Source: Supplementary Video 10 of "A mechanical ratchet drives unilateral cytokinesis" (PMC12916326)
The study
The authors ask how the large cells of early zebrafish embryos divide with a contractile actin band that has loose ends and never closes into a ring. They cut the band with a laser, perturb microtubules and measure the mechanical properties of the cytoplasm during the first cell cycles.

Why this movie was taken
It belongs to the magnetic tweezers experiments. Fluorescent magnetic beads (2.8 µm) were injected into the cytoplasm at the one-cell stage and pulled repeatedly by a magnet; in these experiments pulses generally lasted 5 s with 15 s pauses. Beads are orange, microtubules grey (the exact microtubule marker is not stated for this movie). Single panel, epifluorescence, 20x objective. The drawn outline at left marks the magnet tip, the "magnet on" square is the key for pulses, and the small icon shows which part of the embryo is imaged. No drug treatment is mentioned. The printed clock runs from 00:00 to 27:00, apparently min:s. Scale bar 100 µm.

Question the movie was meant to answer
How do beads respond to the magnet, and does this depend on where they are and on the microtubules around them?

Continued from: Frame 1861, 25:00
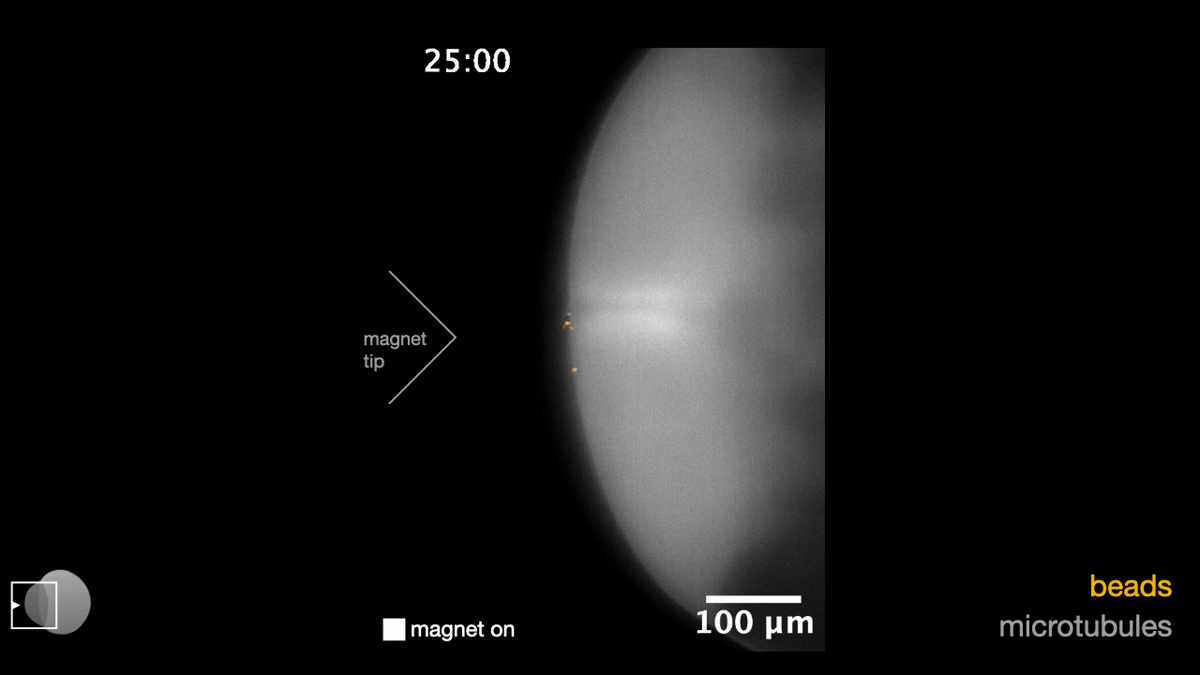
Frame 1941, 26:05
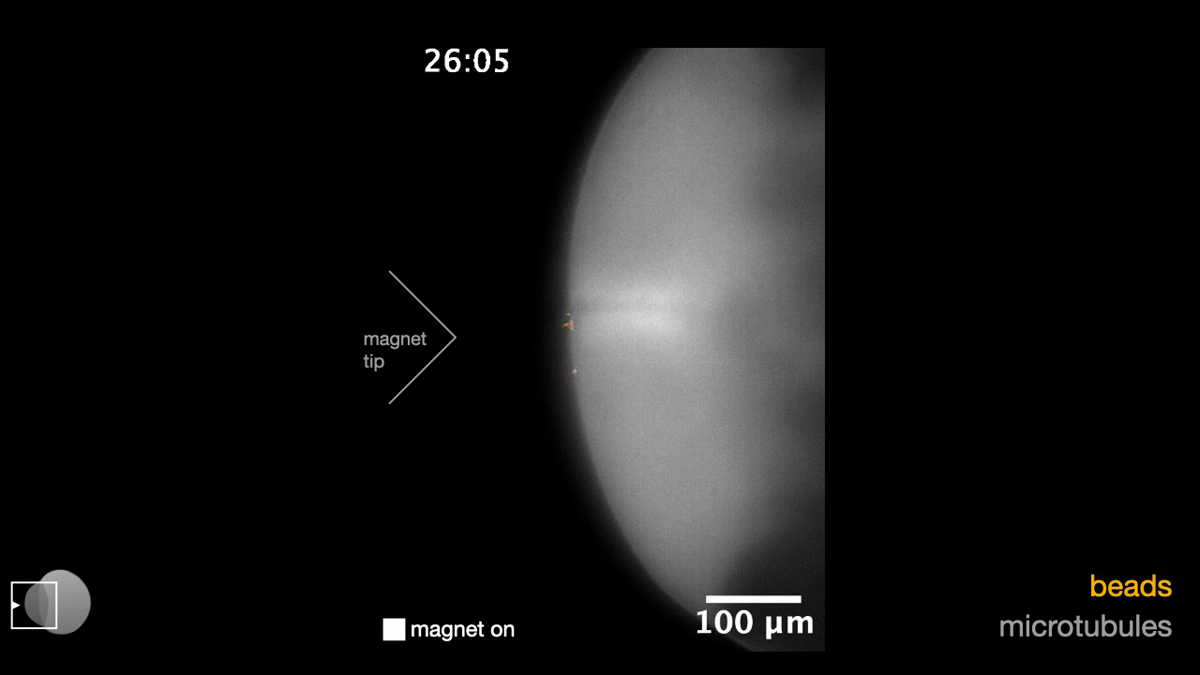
The bead cluster stays at the cortex with no pull acting on it: the magnet is off at every sampled moment, and neither the cluster nor the lone former aster bead backs away from the cell edge by more than about 1–2 µm. The uppermost bead also keeps its earlier slide along the edge. The beads are therefore not being pushed back into the cytoplasm, either by a strongly elastic cortex or by inward flow. They could be lodged in the actin-rich cortex, stuck to one another by residual magnetism, or simply resting in viscous cytoplasm, and these cannot be told apart here. Spots within the cluster change their arrangement by only a few micrometres, which could be small rotations or shifts in focus.

The microtubule-rich flanks continue to brighten near the cell edge and border an ever fainter gap, while the aster bodies stay slightly dimmer than the cytoplasm was during the earlier mitosis. That pattern gives the softening of the aster a visible counterpart, loss of aster microtubules, although no spindle has formed to confirm mitosis and no furrow indents the edge.

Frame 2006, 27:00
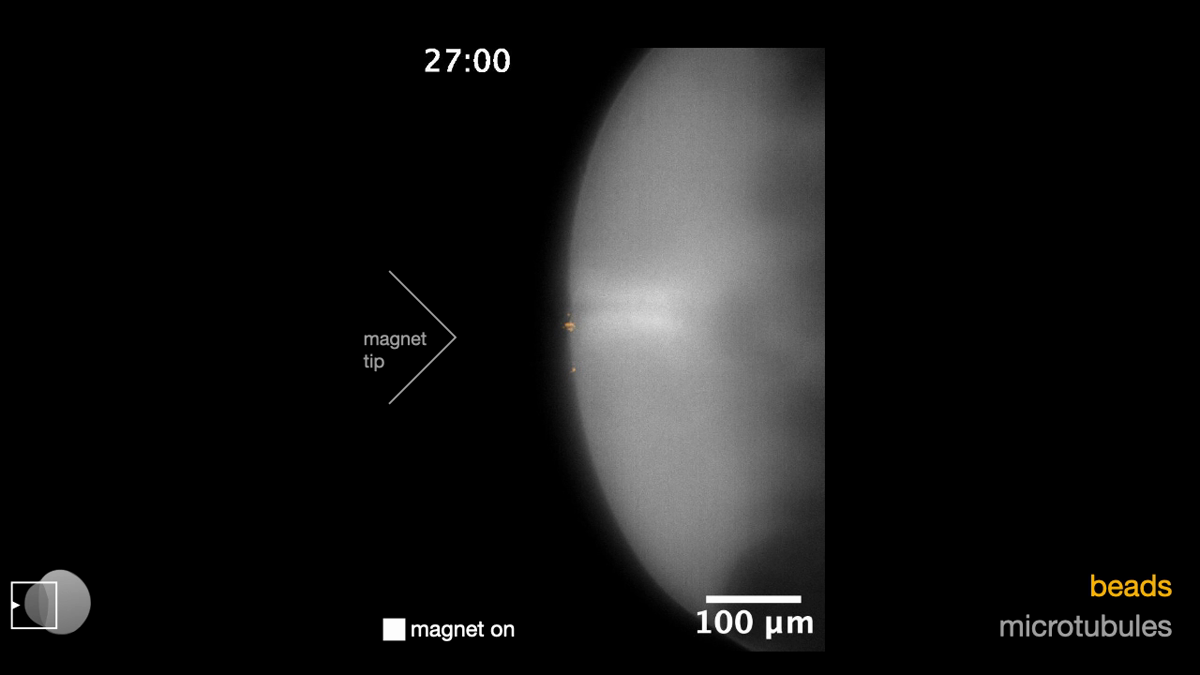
The cortex again stops the beads, so another pull tells us nothing new about the cytoplasm inside. With the magnet on at every sampled moment from 26:15 to 26:40, neither the cluster nor the former aster bead moves more than about 1–2 µm toward the tip, and none retreats once it is off. The cell edge does not visibly bulge under them, and this time no bead clearly slides along it. The cluster's spots brighten, dim and rearrange without a consistent direction, probably through small rotations or changes in focus.

The microtubule system now consists mainly of a bright midplane band reaching the cell edge, probably a furrow array, with only a faint gap left in it; the asters' excess signal has gone. In this study's movie of furrow ingression, asters clear in the same way as M-phase begins while microtubules beside the furrow stay bright, and M-phases come roughly 20 min apart. Mitosis entry is therefore a good explanation for the asters' late softening, but no spindle is resolved here, perhaps because it lies outside the focus or is hidden by the haze. No furrow indents the edge.

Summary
The dividing embryo builds a mechanically patterned cytoplasm: two microtubule asters that resist bead movement, separated by a narrow fluid gap. A bipolar spindle is present by 00:40, and beads near it move with almost no recoil (02:15–03:15). From about 05:00 the poles grow into asters whose fronts advance almost 20 µm/min, so their combined span reaches roughly 270 µm by 08:55 and passes 300 µm by 10:10. From about 06:15 beads travel along the microtubule-poor gap, reaching the cortex from 08:35 onward. A bead inside the neighbouring aster is held: its gain falls from about 30 µm to 5 µm, then to about 1 µm by 12:30. As the asters then lose microtubule signal, returning by about 20:00 to the level seen in mitosis, this region softens. The bead gains about 17 µm (18:15–18:55), then 50 µm (20:25–21:05), and reaches the cortex after 22:20. All pulls last about 30 s, every 2 min by the printed clock, so pull length does not explain this. Bright midplane flanks remain and extend to the cell edge, but no furrow or new spindle is seen by 27:00.

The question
The movie answers partly, but with a strong pattern. Beads in the gap move tens of micrometres and keep their gains away from the cortex (10:25–12:00, 16:15–16:55), which indicates mainly viscous cytoplasm. The aster bead moves 1–5 µm in pulls from 08:15 to 16:40. Its slow retreats are not good evidence of elasticity, because they follow even a 1 µm gain and the microtubule pattern drifts the same way. Location and time therefore matter, and the link with microtubules is supported but correlative: the same bead, at nearly the same distance from the tip, moves 5 µm at 16:15 and 17 µm at 18:15 as aster signal falls. Pull also rises near the tip, but that comparison and the bead's earlier shrinking gain despite its approach argue against distance alone. The main aster evidence comes from one bead, force is uncalibrated, and there is no microtubule perturbation here. Beads at the cortex (24:30–27:00) are uninformative about the cytoplasm.

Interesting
1. The aster softens as its microtubule signal disappears, while the midplane flanks stay bright (18:15–23:30). In this study's ingression movie asters clear likewise as M-phase begins, so mitotic entry is a likely cause. Softening and signal loss are fairly secure; mitotic entry is not, since no spindle is seen. Pulling many calibrated beads alongside a cell-cycle reporter, with and without cell-cycle arrest, would test this.

2. The aster bead drifts away from the midplane (08:55–15:00) and away from the magnet in most pauses, while another bead is displaced toward the midplane (05:00–08:00). Growing asters may carry or push cytoplasm. In frog extract and medaka embryos, actomyosin flows carry cytoplasm away from a fluidised midplane (PMC13640693, preprint), and a similar flow could act here. The drift is moderately certain, its driver unclear. Tracking non-magnetic beads and yolk granules, then perturbing microtubules or actomyosin locally, would separate flow from attachment.

3. The midplane flanks keep their brightness and strengthen near the cell edge to 27:00, while the gap between them fades. They may be the furrow microtubule array, which in zebrafish persists into the second cycle (PMC2686166). The change in signal is clear; the identity is a moderately confident guess, and focus may contribute. Confocal imaging of microtubules and actin through furrowing, with photobleaching to measure turnover, would test it.

